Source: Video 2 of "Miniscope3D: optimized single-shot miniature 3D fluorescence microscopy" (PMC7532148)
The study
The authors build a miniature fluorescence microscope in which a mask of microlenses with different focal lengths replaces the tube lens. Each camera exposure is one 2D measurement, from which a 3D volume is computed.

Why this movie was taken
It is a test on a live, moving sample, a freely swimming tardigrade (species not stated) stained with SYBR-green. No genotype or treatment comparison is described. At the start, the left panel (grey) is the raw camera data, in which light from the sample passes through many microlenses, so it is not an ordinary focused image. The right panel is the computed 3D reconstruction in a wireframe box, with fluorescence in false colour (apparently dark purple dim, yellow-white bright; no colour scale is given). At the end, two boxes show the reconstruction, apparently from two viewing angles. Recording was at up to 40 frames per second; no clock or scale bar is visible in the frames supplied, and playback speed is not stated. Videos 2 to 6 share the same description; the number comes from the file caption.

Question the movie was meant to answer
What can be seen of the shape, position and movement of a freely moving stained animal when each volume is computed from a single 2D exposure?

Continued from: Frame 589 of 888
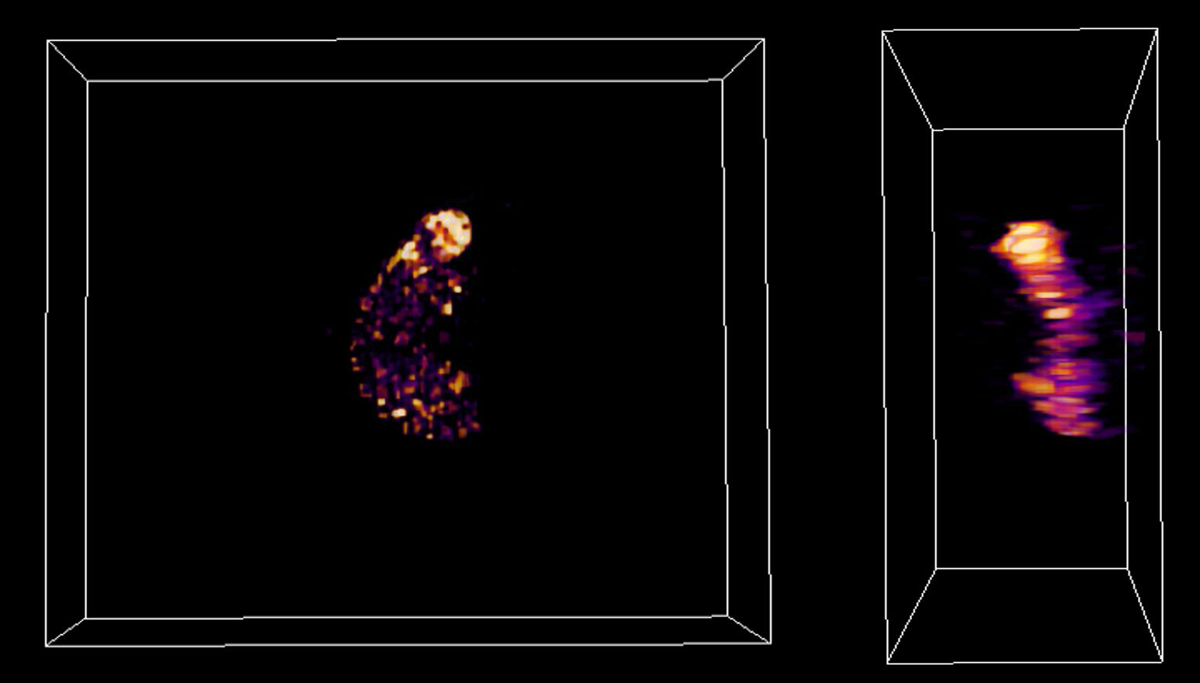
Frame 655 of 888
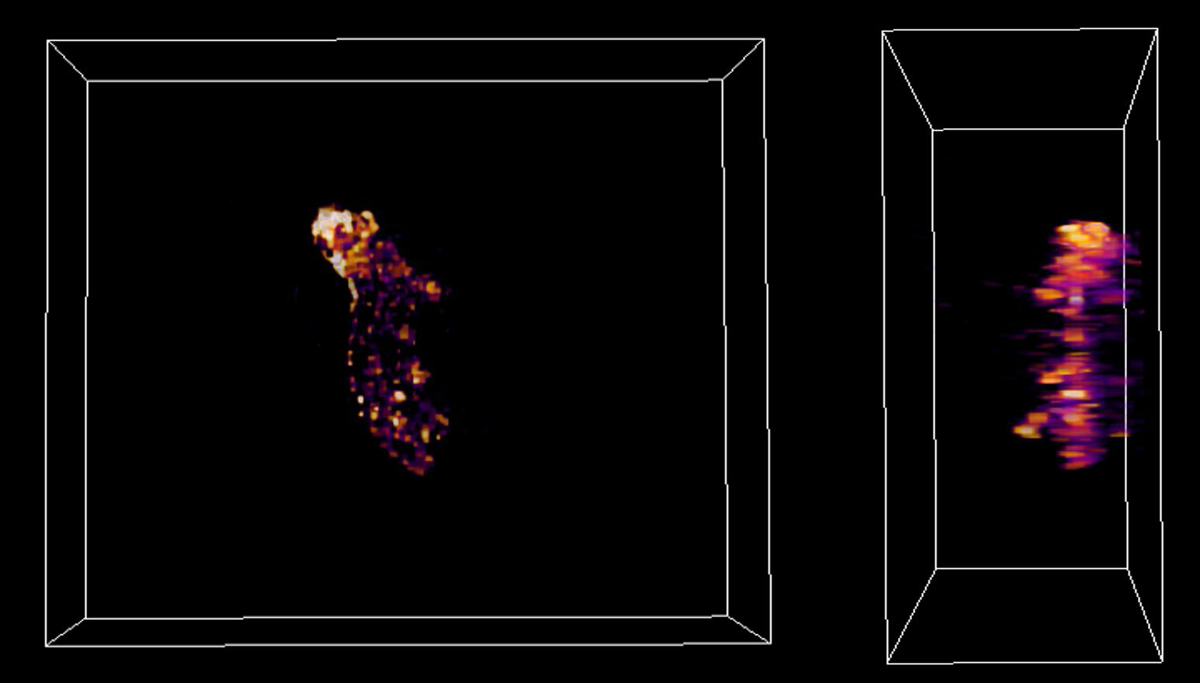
The tardigrade repeats the opening movement step for step, so this is the first recording replayed, now with depth. It again snaps into a tighter curl within the first ten frames, then uncurls with its brightly stained end leading. The side view shows that this opening is also a swing through depth: the bright end moves still farther from the trunk's depth as the curl tightens, crosses to the other side mostly in one quick step as it swings outward, then settles closer to the trunk. Part of the lengthening inferred for the opening was therefore tilt.

The face-on view also shows what the oblique view left nearly straight: the bright end crosses to the formerly convex side by the current frame, leaving a mild S. The dim end does not switch sides, so whole-body rolling alone cannot explain this. Probably the strands that held the curl relax while strands on other sides of the front or rear trunk contract, using body fluid to transmit the force.

Because the animal bends both ways, curling is weaker evidence for a belly side. Stained bumps project from one flank, and another projects in depth near the dim end. These probably include legs, though claws are not resolved.

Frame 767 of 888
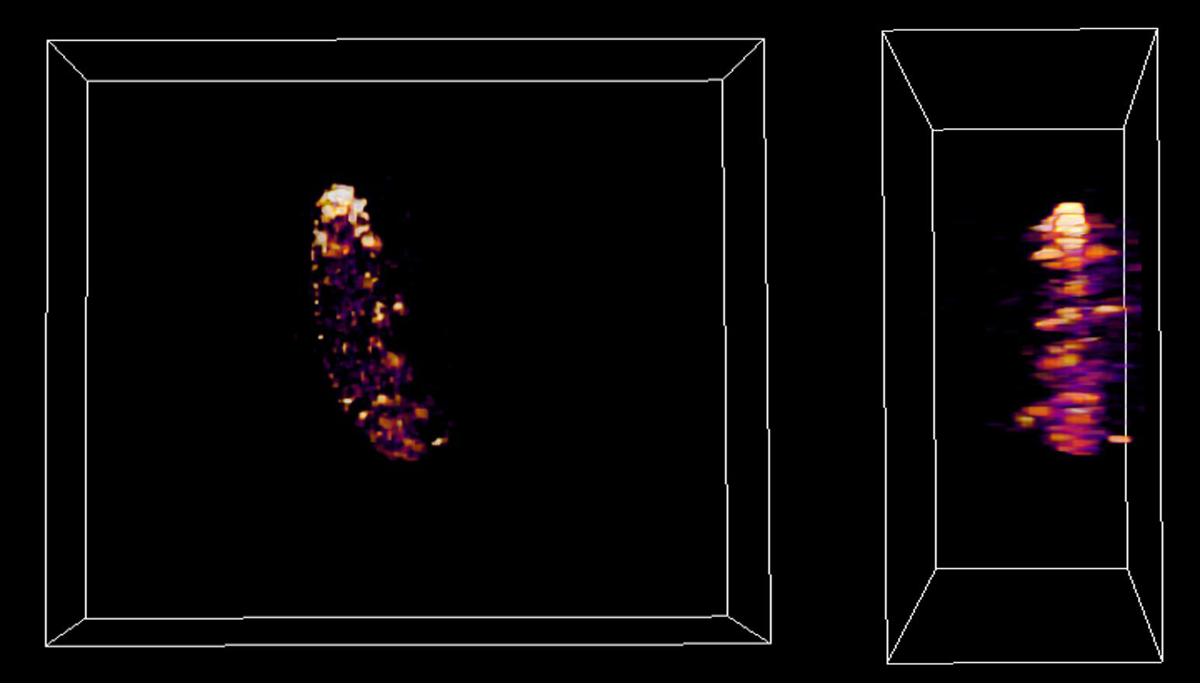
The replay continues through the stretch and gentle re-curl already described from the oblique view, and the face-on view shows it starts from an S-bend. The tardigrade's brightly stained end first stays bent toward the formerly convex side and pushes slightly farther. The trunk then lines up with it, leaving the body longest and nearly straight, before the bright end swings back and the dim end curves toward the original concave flank. Probably the strands that bent the front or rear trunk relax first, letting body pressure extend the animal, and strands along the concave flank then shorten. In depth, the broad bright region narrows and lines up with the trunk, so the animal also loses some twist or tilt.

Stained bumps stand out along the concave flank as the trunk straightens, and the side view shows some on opposite depth sides at similar body levels. Left and right legs would fit, partly restoring the case for a belly side. Fine spots lining the other flank are probably epidermal nuclei.

The spot beside the dim end stays put and lies at a different depth from most of the trunk, favouring a separate particle, although a gripping leg tip is possible.

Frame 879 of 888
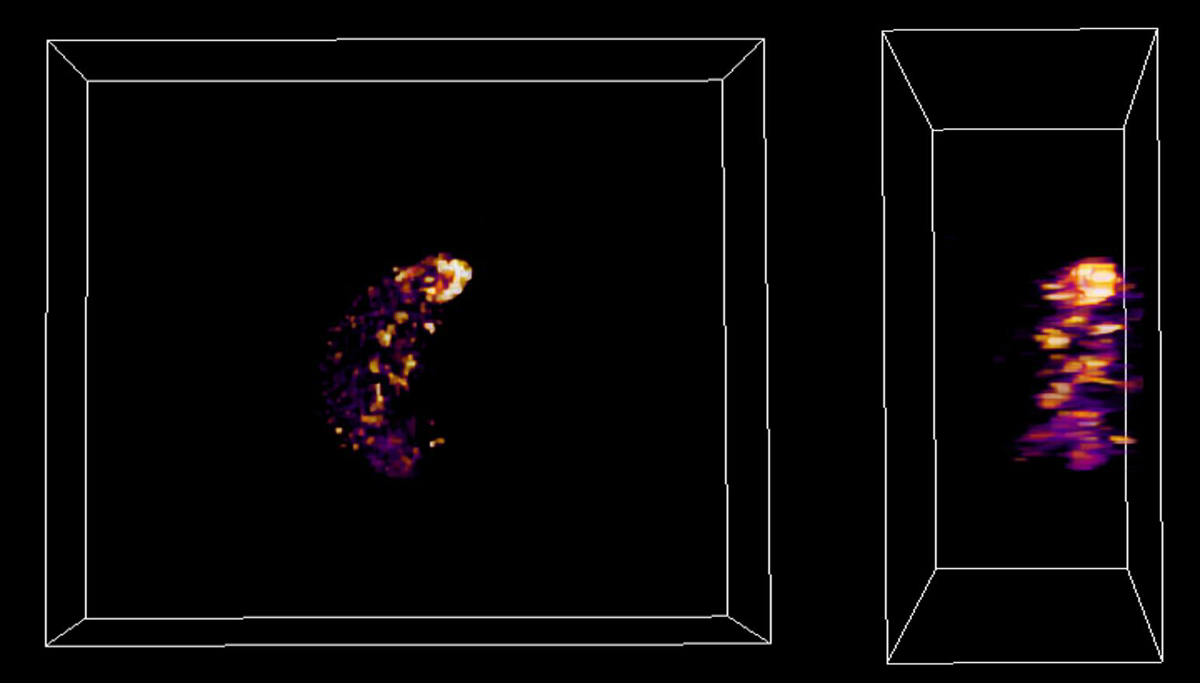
The replay reaches the slow lean and sharp curl seen earlier from the oblique view; it is the same curl, not a second one. The two new views test how much of it was real bending. The tardigrade's brightly stained end leans slowly toward the concave flank, eases back slightly, then swings sharply inward in about a dozen frames, and the curl holds to the current frame. The face-on end-to-end distance falls by roughly a fifth to a quarter, close to the oblique estimate, while the bright mass shifts only modestly in depth. Most of the apparent shortening was therefore true bending, with tilt a smaller contributor. The dim end moves little, so muscle strands along the concave flank of the bright half probably shorten together while that end stays braced.

The trunk broadens slightly, and the neat row of spots on the convex flank scatters, which fits displaced body fluid plus a slight roll. SYBR-green-bright clusters now form two loose columns at different depths, as left and right legs or paired ganglia would, though gut cells remain possible.

The dim end draws away from the neighbouring spot, which stays put; this favours a separate particle over a gripping leg tip.

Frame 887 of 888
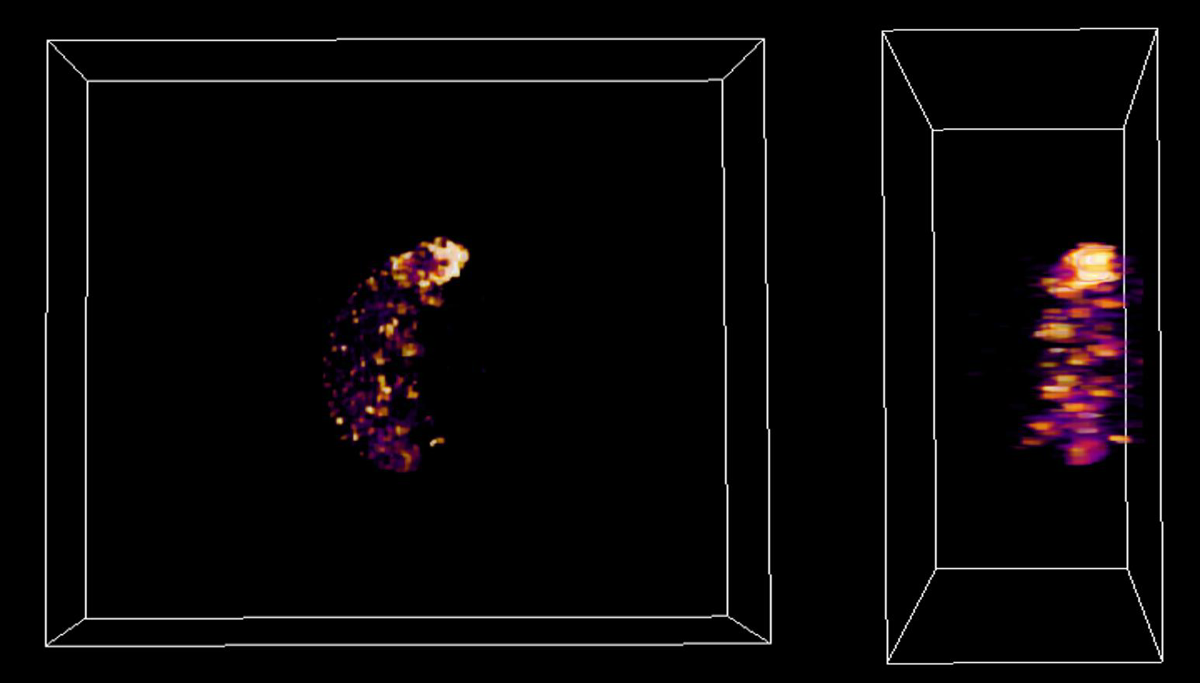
The tardigrade starts to let its curl out, and the replay ends where the first recording was cut. The brightly stained end eases steadily away from the trunk while the dim end barely moves, so the end-to-end distance grows by about a twentieth. The bright mass stays at nearly the same depth, so the partial lift seen earlier from the oblique view was mostly real unbending rather than reduced tilt. Muscle strands along the concave flank of the bright half are probably relaxing, with pressurised fluid and cuticle restoring length.

The SYBR-green-bright spots rearrange more abruptly, early in the interval: a row emerges along the concave flank, and the convex flank regains its neat edge of spots. A small roll fits, partly reversing the scattering I noted last time. In depth, some clusters form side-by-side pairs at similar body levels, consistent with left and right legs or paired ganglia, though gut cells remain possible. The bright end's identity is still unsettled, and the spot beside the dim end again stays put.

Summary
Tardigrades bend by shortening muscle strands against pressurised body fluid and a flexible cuticle, as known from other work. SYBR-green should mainly mark nuclei and other DNA-rich material, so muscle action here is inferred from posture. No clock is shown, so times are frame numbers. The movie holds two recordings, 1–299 and 301–587, separated by a cut; from 589 it replays the first one from two new directions. In the first, the tardigrade snapped tighter by frame 9, uncurled and nearly straightened by 91, stretched to its longest near 150, re-curled gently by 203, then leaned slowly and curled fast just before 261, and began to open by 299. In the second, it stretched, curled fast near 355 and eased open by 413, then lengthened and quickly shortened by 525. The replay shows that the first uncurling included a swing through depth and overshot into a mild S (655, the same moment as 67), and that the fast curl was mostly true bending. The brightly stained end made most of the large swings while the dim end usually moved less, and the animal travelled little.

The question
Partly answered. The reconstruction shows the tardigrade's overall outline, its bright end and many stained spots, and follows its bending through time (frames 1, 261 and 525). The paired views add depth to the same events: the bright end crosses in depth between about 607 and 621, and clusters lie side by side at different depths at 887. Because both views come from the same computed volumes, their agreement is not an independent test. Tissue that keeps its order between neighbouring frames supports real tracking. Claws, certain legs, single nuclei and head-tail direction are not resolved. Streaking along depth, brightness changes tied to posture, and the lack of scale, clock or independent view limit measurement of position, speed and accuracy.

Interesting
1. The tardigrade bends mainly in its brightly stained half while the dim end stays comparatively still, in depth as well as sideways. Hind legs may anchor it, or muscle use may differ along the trunk. The asymmetry is fairly clear; anchoring is a guess. Brightfield imaging of the claws, with and without a surface to grip, would test it.

2. Two separate curls, before 261 and near 355, have a slow drift followed by a swing lasting about a dozen frames; the curl at 837–861 is the first of these replayed. This could reflect a switch from weak to coordinated muscle shortening. My confidence is moderate to low: there are only two events, only the first has a depth view, and playback speed is unknown. Timestamped midline tracking with muscle calcium imaging would test it.

3. Stained clusters form lengthwise rows, with some pairs in depth (887), and the bright mass sometimes has a dim centre (155, 299, 589). Legs or the four trunk ganglia, and brain nuclei around neuropil (PMC4015553) or a pharynx, would fit; gut or gonad would too. One cluster moved alone and back near 541–577, as a stepping leg or gut contents might. Confidence in identity is low. Confocal imaging of the same animal with nuclear and neuronal labels would decide.

